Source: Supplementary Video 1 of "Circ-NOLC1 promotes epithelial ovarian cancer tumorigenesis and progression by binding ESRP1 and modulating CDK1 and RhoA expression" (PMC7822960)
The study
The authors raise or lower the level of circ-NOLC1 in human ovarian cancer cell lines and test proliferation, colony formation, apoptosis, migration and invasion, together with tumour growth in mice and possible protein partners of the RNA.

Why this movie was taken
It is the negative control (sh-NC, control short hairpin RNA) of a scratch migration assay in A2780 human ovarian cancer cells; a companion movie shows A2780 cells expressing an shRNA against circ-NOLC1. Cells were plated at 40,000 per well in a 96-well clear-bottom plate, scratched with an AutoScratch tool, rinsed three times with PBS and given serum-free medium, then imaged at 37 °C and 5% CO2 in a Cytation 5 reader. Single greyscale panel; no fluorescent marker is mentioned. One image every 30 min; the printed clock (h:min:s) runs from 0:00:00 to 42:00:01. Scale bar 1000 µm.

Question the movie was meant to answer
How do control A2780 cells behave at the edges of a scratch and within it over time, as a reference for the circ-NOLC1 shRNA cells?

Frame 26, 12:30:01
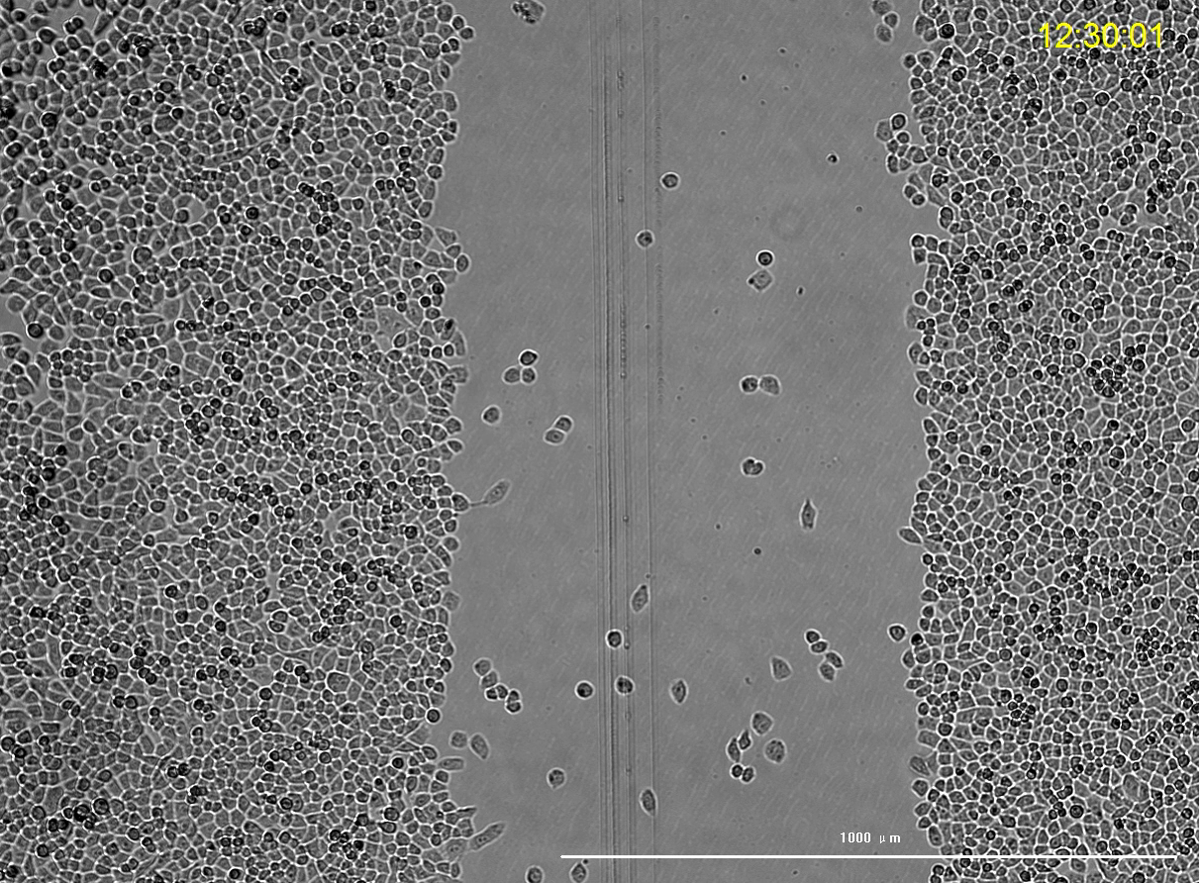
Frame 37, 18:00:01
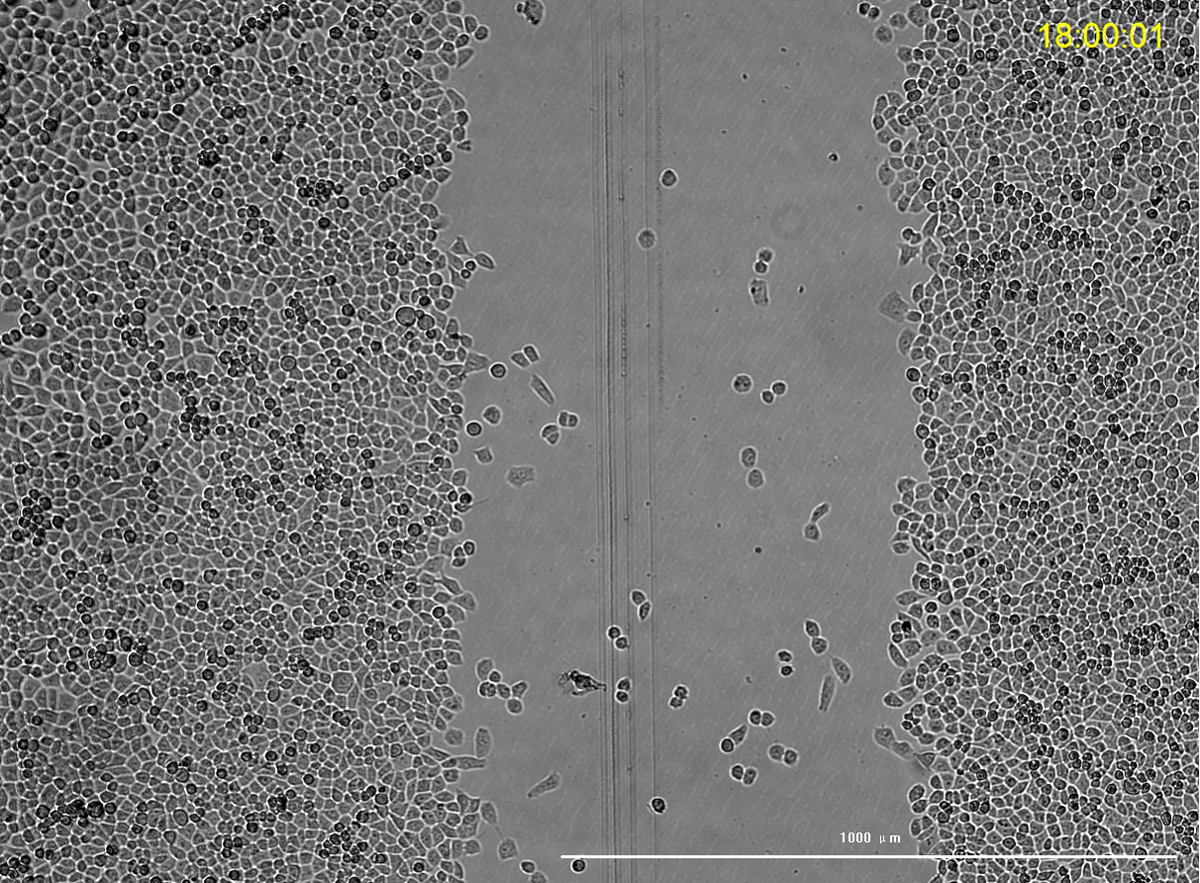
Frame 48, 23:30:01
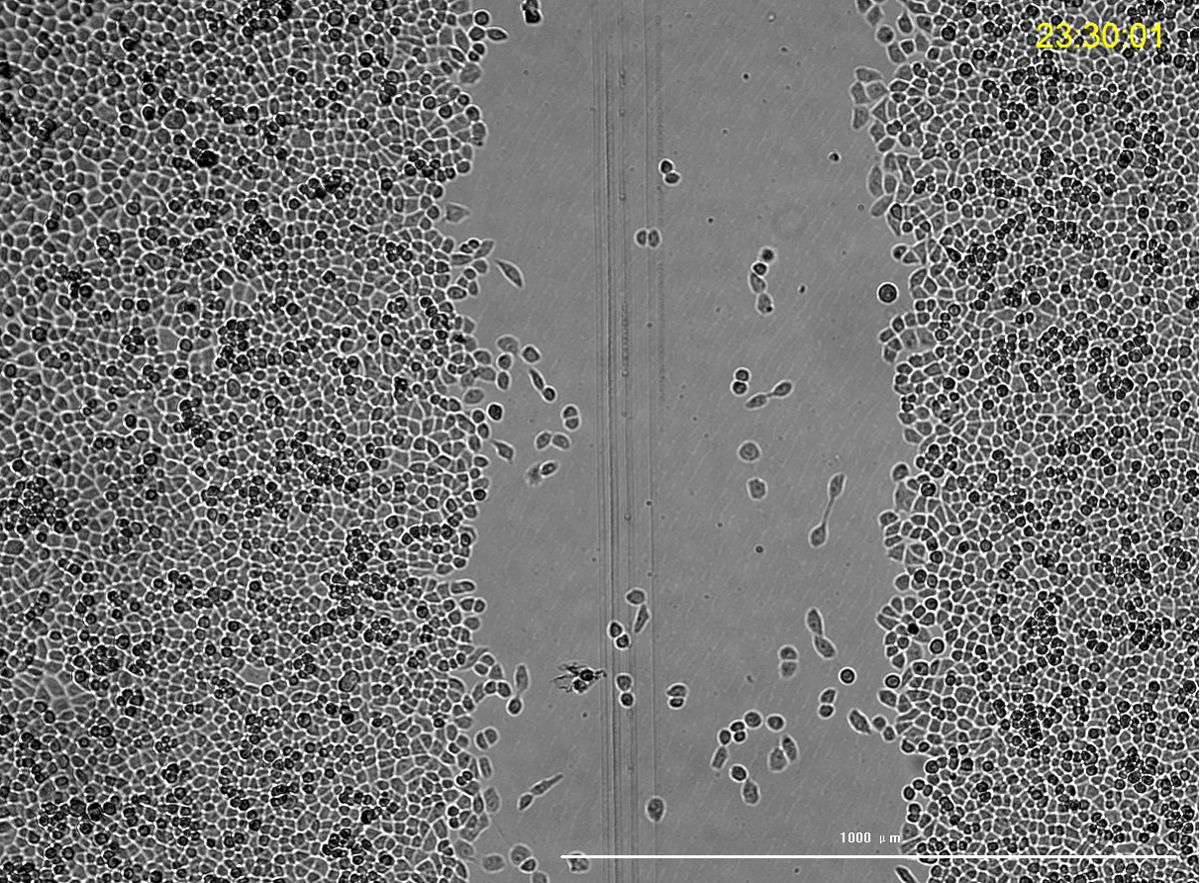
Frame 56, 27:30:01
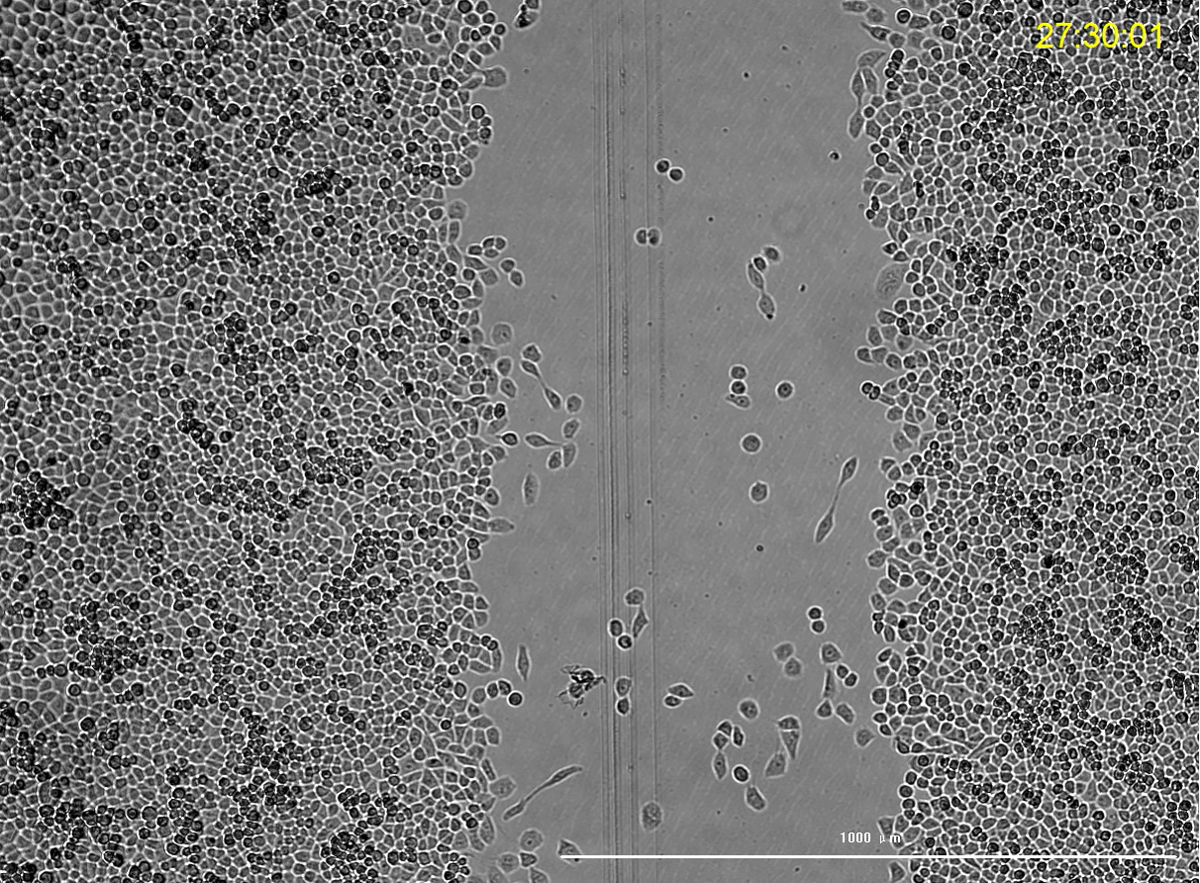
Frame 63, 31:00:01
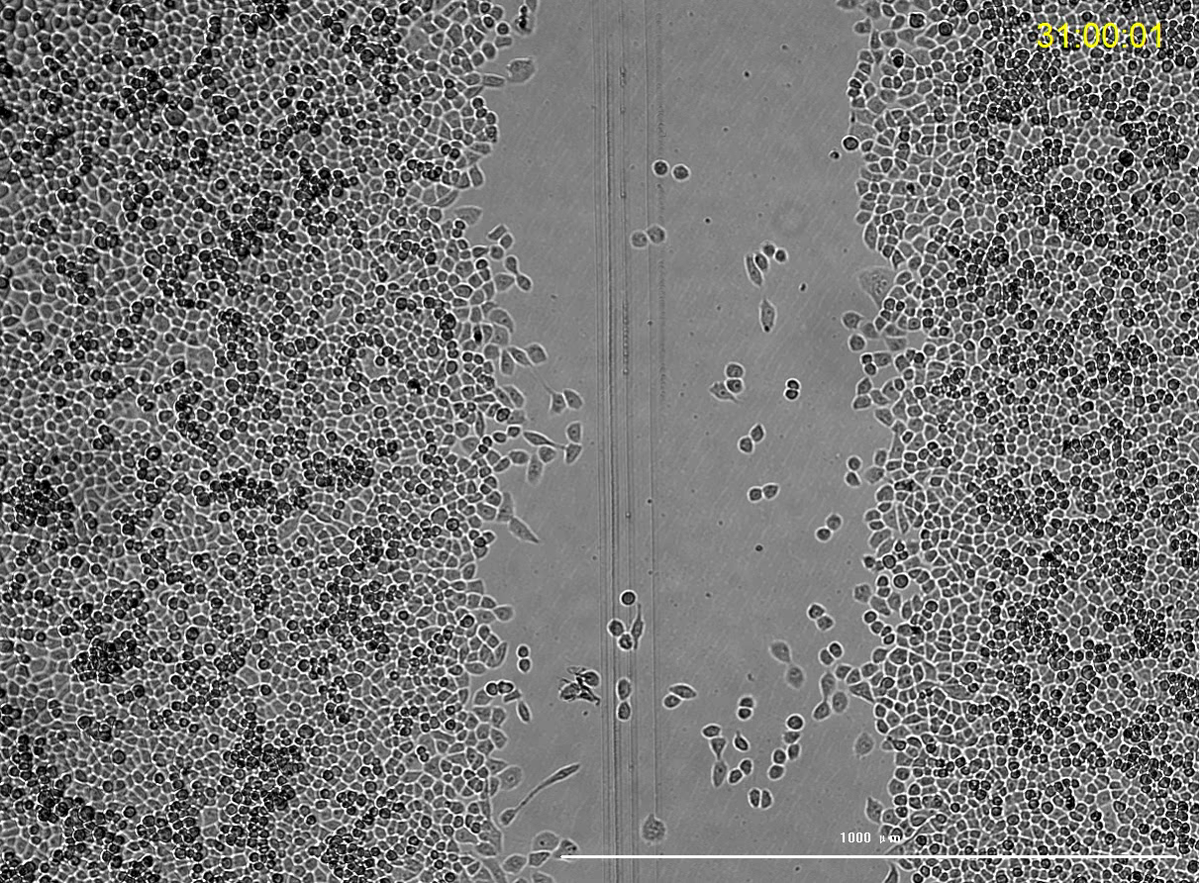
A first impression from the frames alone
Round-cell clumps nucleate early and stay at fixed sites while the margin advances. Seen: several compact clusters of round cells recognisable by about 12-14 h, one in the upper part and one in the lower middle of the close-up region, can be matched to clusters at almost the same sites until 42 h. By eye they shift only a few tens of µm, not consistently toward the gap, while the margin moves roughly 150 µm. This is earlier than the 33 h emphasised in the notes, so later growth looks like accretion at existing sites. Inference: either the clumps are anchored to a nearly stationary sheet, so closure comes mainly from cells near the edge rather than the deep sheet being pushed outward, or the clumps are uncoupled from a sheet sliding beneath them. The first reading would weaken the notes' 'crowding from behind' explanation.

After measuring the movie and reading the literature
Deep cell sheet stays still as edge advances
In four of four sheet edges in two scratch movies of ovarian cancer cells, the sheet more than about 150 micrometres behind the cut hardly moved while the edge advanced; early heaps of round cells in the control stayed near their places for about 15 hours, but only about half of those sites could still be matched at 42 hours.

The first reader saw heaps of round cells form early in the left sheet of the control scratch and stay put while the margin advanced. I removed stage drift and tested this in both movies.

What went against it comes first. Of the 12 strongest early sites in the left control sheet, 9 are still near a dense site at 27 h (null 2.9) but only 6 at 42 h (null 2.8, p = 0.037), and 2 at exactly the same point. Only 4 of the 12 strongest late heaps were dense sites at 14 h. In the knockdown movie the left sheet shows no persistence (3 of 12) while the right does (10 of 12 at 27 h, 7 at 42 h). So fixed sites are real for about 15 h in 3 of 4 sheets, and growth at old sites is a minority of the final pattern.

The clear example is one upper heap: scattered round cells at frame 21, a compact group of about ten by frames 25-29, and present at every sampled time to 42 h. It shifts about 30 µm away from the gap; the left margin moves 146 µm meanwhile. The lower one is a loose, changing patch.

The stronger result is the sheet. In 4 of 4 sheet edges, only 3-10% of the margin's advance crosses a line 150 µm behind the start (3-11 µm of tissue against 101-162 µm of advance). Net motion 150-360 µm behind the left control margin is 2.0 ± 2.2 µm in 30 h. Clump-rich and pale windows there move alike, so a sheet sliding beneath the heaps is unlikely, although cells hidden directly below cannot be seen. The method recovers synthetic and added shifts.

Why the advance stays in the edge band is inferred. Approximate counts ahead of the 150 µm line nearly double at steady density while outer rows thin, which suggests division there plus spreading. Division was neither counted nor blocked, and flow does not measure force, so local pushing within the band remains open. What is unlikely is closure by outward movement of the deep sheet. Blocking division, nuclear labels and z-stacks would settle it.

The source paper gives wound areas and indices only (Figs 3, 7, 8). A still deep sheet with a slow, division-led front is described in MDCK, and multilayers starting at scattered points in a check. This is an ordinary case of known behaviour, useful as a caution about what the index measures.

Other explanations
1. Clumps uncoupled from a sheet sliding beneath them (about 4%). Against: pale sheet around them has near-zero net flow. For: nothing measured; hidden basal cells cannot be seen.

2. Persistence is mostly of hotspots, with clumps dissolving and new ones forming (about 50% as the main account of the 42 h pattern; compatible with a stationary sheet). For: 6 of 12 early sites matched at 42 h and only 4 of 12 late sites dense early; some tracked sites wander. Against: the upper clump is continuous at 30 min steps over frames 22-44.

3. Drift, fixed shading or compression pins the pattern (about 3%). Against: drift removed, clumps are resolved cells, motion-bias tests passed, and the left knockdown sheet, processed the same way, gives no site persistence.

4. Pushing from the deep sheet moves the margin (about 5%). Against: only 3-10% of the advance crosses the 150 µm line in 4 of 4 sheets. Pushing inside the outer 150 µm is not excluded, and flow does not measure force.

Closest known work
Nearest: PMC5990758 (opened, passages): in expanding MDCK sheets velocity far from the front is zero; at jamming density the front is slow and 'mainly due to divisions'; density fluctuations are carried at the local sheet velocity. Same: stationary deep region, pattern at rest with it. Differs: MDCK strips, no clumps.

PMC13768340 (opened, passages): MDCK stratification by nucleation and growth, with isolated delaminated cells first and clustered ones later; also intestinal cancer organoids. Same kind: dispersed early origins. Differs: confocal, no scratch or margin comparison in the passages read.

PMC4208362 (opened, passages): edge position alone cannot separate motility from proliferation; crowded agents in its model are relatively immobile.

PMC6137025 (opened): OV90 and OVCAR3 cells detach singly or as clusters from organoids; a related fate, not the same event.

PMC4506581, PMC7140084, PMC9977464: search listing only, not opened.

Left as new: only the measurement itself in A2780 scratch wounds, i.e. a depth profile with 3-10% of the advance crossing the 150 µm line, and partial persistence of clump sites.

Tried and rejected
'Accretion at fixed sites until 42 h' as a general rule: rejected (6 of 12 matched, 2 of 12 at the same point). Repeat in the knockdown left sheet: failed (3 of 12, null 3.0). Registration on non-groove gap features failed because moving cells entered the crop; specks used instead. First margin detector merged satellite cells (614 px at frame 85); replaced by 50% texture crossing. Fixed-threshold clump map varied with focus; replaced by per-frame percentile. Clump counts by area were inconsistent and not used. A check returned nothing; rerun as 22-23. The ensemble peak at 1-frame lag locks to whole pixels, so lags 2 and 4 were used. The spot counter marks noise in the empty gap and undercounts clumps; counts are approximate. Centroid tracking can hop. Direct counting of divisions was not done.

